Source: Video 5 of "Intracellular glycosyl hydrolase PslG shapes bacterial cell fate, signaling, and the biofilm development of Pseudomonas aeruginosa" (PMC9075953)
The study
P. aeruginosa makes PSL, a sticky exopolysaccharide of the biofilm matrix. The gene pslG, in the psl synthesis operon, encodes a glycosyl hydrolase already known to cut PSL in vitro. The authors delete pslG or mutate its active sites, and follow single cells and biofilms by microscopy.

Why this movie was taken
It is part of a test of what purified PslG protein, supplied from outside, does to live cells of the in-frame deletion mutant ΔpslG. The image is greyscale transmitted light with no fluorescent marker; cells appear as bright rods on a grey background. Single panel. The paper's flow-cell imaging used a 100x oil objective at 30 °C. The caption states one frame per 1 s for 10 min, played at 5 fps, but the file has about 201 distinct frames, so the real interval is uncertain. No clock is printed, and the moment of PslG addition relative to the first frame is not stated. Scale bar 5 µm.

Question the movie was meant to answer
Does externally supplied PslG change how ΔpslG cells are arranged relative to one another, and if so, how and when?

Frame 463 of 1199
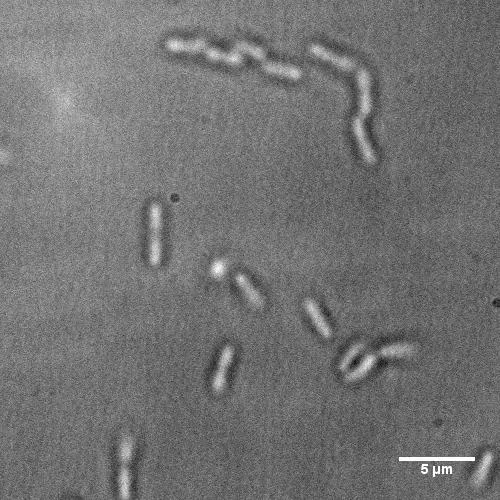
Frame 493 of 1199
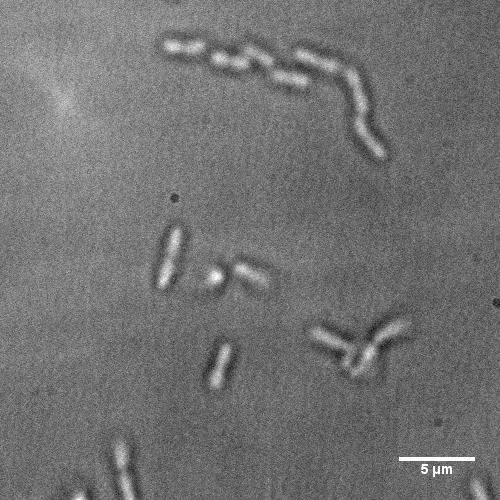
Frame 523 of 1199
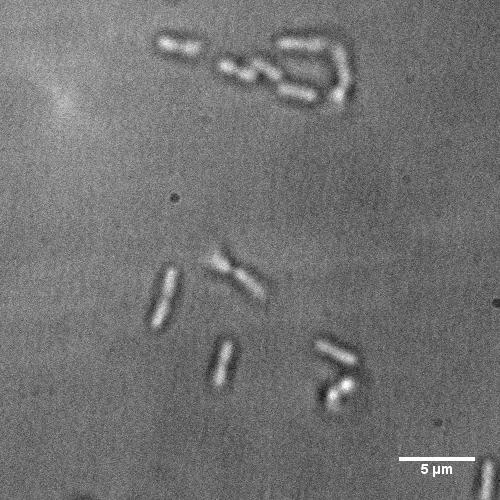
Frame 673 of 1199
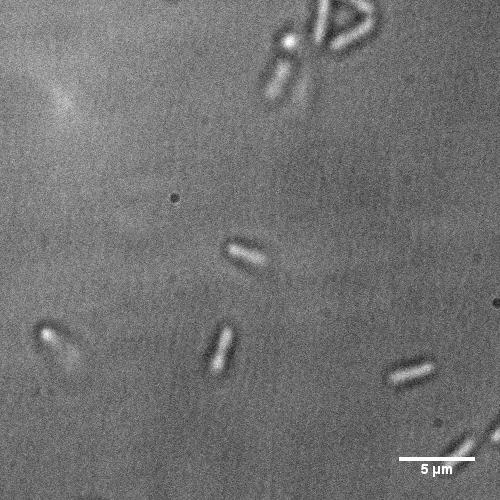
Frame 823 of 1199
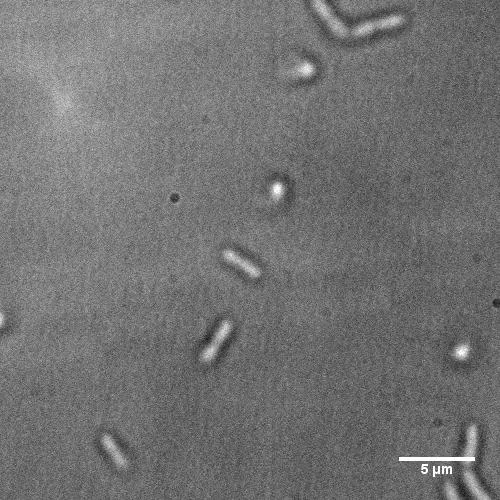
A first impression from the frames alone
Links in the file that comes apart look staggered, while links in the resistant chain look tip to tip. Frames: at 444-493 the upper file lies in echelon, with neighbouring poles offset sideways and slightly overlapping and dark notches between rods. The adjacent three-rod chain meets tip to tip at smooth corners. The staggered file loses a cell by 523, another at 625-637, and its last pair parts by about 691. The tip-to-tip chain keeps both hinges until about 1075. The notes record unequal resistance but do not relate it to link geometry. Inference: offset poles may be held only by surface polymer that PslG can reach, whereas tip-to-tip links may be younger, keep some shared envelope, or shield PSL between the poles. Geometry visible before a break might then predict which link fails. With two groups this is only a lead.

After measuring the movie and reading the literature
Cell links change shape; two fixed types unsupported
In mutant bacteria given a sugar-cutting enzyme, two of the five cell-to-cell links followed changed between a sideways-stepped and a tip-to-tip shape while still joined, so the shape does not mark two lasting kinds of link; whether shape affects breakage cannot be told from so few.

The tests that would settle the claim cannot be run: there is no mock-treated ΔpslG movie, no membrane dye, and only five followed links in two groups. Whether link shape influences link life is therefore open. What can be tested is whether 'stepped' and 'tip to tip' are two lasting kinds of link.

ΔpslG cells treated with PslG come apart in this movie. A file of four rods that broke up looked stepped; a three-rod chain beside it, which lasted longer, looked tip to tip. In the flat, in-focus images at 441-507 the average difference is real: mean offset beyond simple bending at 441 is 10.0 px in the file and 2.7 px in the chain. That supports the reader. But the groups overlap. One of the two chain links, FG, is stepped by 6-9 px, like AB (about 6) and CD (7-11) in the file. Only EF is truly tip to tip.

The poses also change. CD goes from stepped (441-537) to a tip-to-tip corner (561-585), back to stepped (597-621), and nearly tip to tip at 627, just before it breaks (images). FG goes from stepped to tip to tip by 1051-1063. That is 2 of 5 links, one in each group. The other three did not switch in the frames I could measure; EF stayed tip-like. Late frames are tilted, so projection may add to the change.

Within the file, the least stepped link opened first (AB, about 465), then CD (627-633), then BC (645-691). This runs against the claim, but three breaks prove no rule, AB's rods overlap in projection beforehand, and BC's end is approximate. Position at the chain end, collision history, and the longer chain rods are confounded with it.

The best reading is a flexible link that can pass between poses. Its material and the way the poles move are inference; the paper shows PSL around septa and says chains can break by bending. By eye, a near-collinear link also breaks in Video 4, while others persist there. Tip spacing is not constant, contrary to my first version.

The paper shows PSL-held chains and their breakup (Figure 5B) but I found no link geometry in the text or the figures and supplements opened. The nearest outside result is E. coli daughters sliding side by side on agar. The proposed two-class rule is not supported, and what is left is modest: joint poses in two links are not fixed.

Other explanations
1. Reader's mechanism: two link classes, stepped ones open to PslG, tip-to-tip ones younger, sharing envelope or shielding PSL. For: mean offset and group lifetime both differ in the stated direction (2 groups); EF stayed tip-like through 1063. Against: FG stepped but lasting, AB least stepped but first to go, CD and FG switch. No dye, no link age. 7%.
2. A weak statistical effect of pose on lifetime without fixed classes. For: group averages. Against: reversed order inside the file (n = 3). 15%; not excluded.
3. Mechanical load and chance: the file's AB and CD are end links and groups tumble. Not separable from enzyme action. About 45% as main cause of the order.
4. History: a drifting pair touches the ancestor group at 337-361, so some file links may come from collision; identities are lost at 367-403. About 20% as contributor.
5. Cell length: chain rods are longer (axes 36-40 px against 21-35 px). Confounded; 15% as contributor.
6. Projection: out-of-plane tilt alters offset. It certainly adds error; FG's step at 441-507 is in focus, CD's return to a step at 597-621 is seen in four images (three usable fits). About 15% that it explains most of the switching.

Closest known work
PMC9075953 (source, opened): nearest. Same material; PSL-linked chains, PslG breakup, breakage by bending. Left over: only the pose change of 2 links and no clean two-class split.
PMC2818839 (opened at passages): E. coli daughters slide from end-to-end to side by side on agar, rarely on HA gel, not seen in liquid; same geometry, different organism and cause, no hydrolase.
PMC10382557 (opened at passages): PslG disperses PAO1 aggregates that grow by collision and clonal growth; not single links.
PMC6519844 (opened at passages): link breakage in pole-linked IgA chains; no geometry term in passages read.
PMC6813494 (opened, searched): nothing on cell links.

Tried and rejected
Withdrawn from my first version: constant one-cell-width tip spacing. Most intact in-focus links are 14-16 px, but AB is 4-9 px before opening, CD 11-18, FG 12 at 955, EF 18-19 at 1051-1063 and a triple link 11 at 409. Also withdrawn: the title that shape does not predict breakage, as five links cannot show this.
Failed fits discarded: rod G after 513, several first guesses at 409, 925, 955, 1051, 1063 and 13, CD at 609.
Frame-1 file PQRS: PQ tip to tip (excess about 1), QR and RS stepped (10.5-12). A three-rod group persists 85-619, but identity is lost at 55-79, so it is not counted for or against.
The chain's break could not be assigned to EF or FG. No survival analysis.

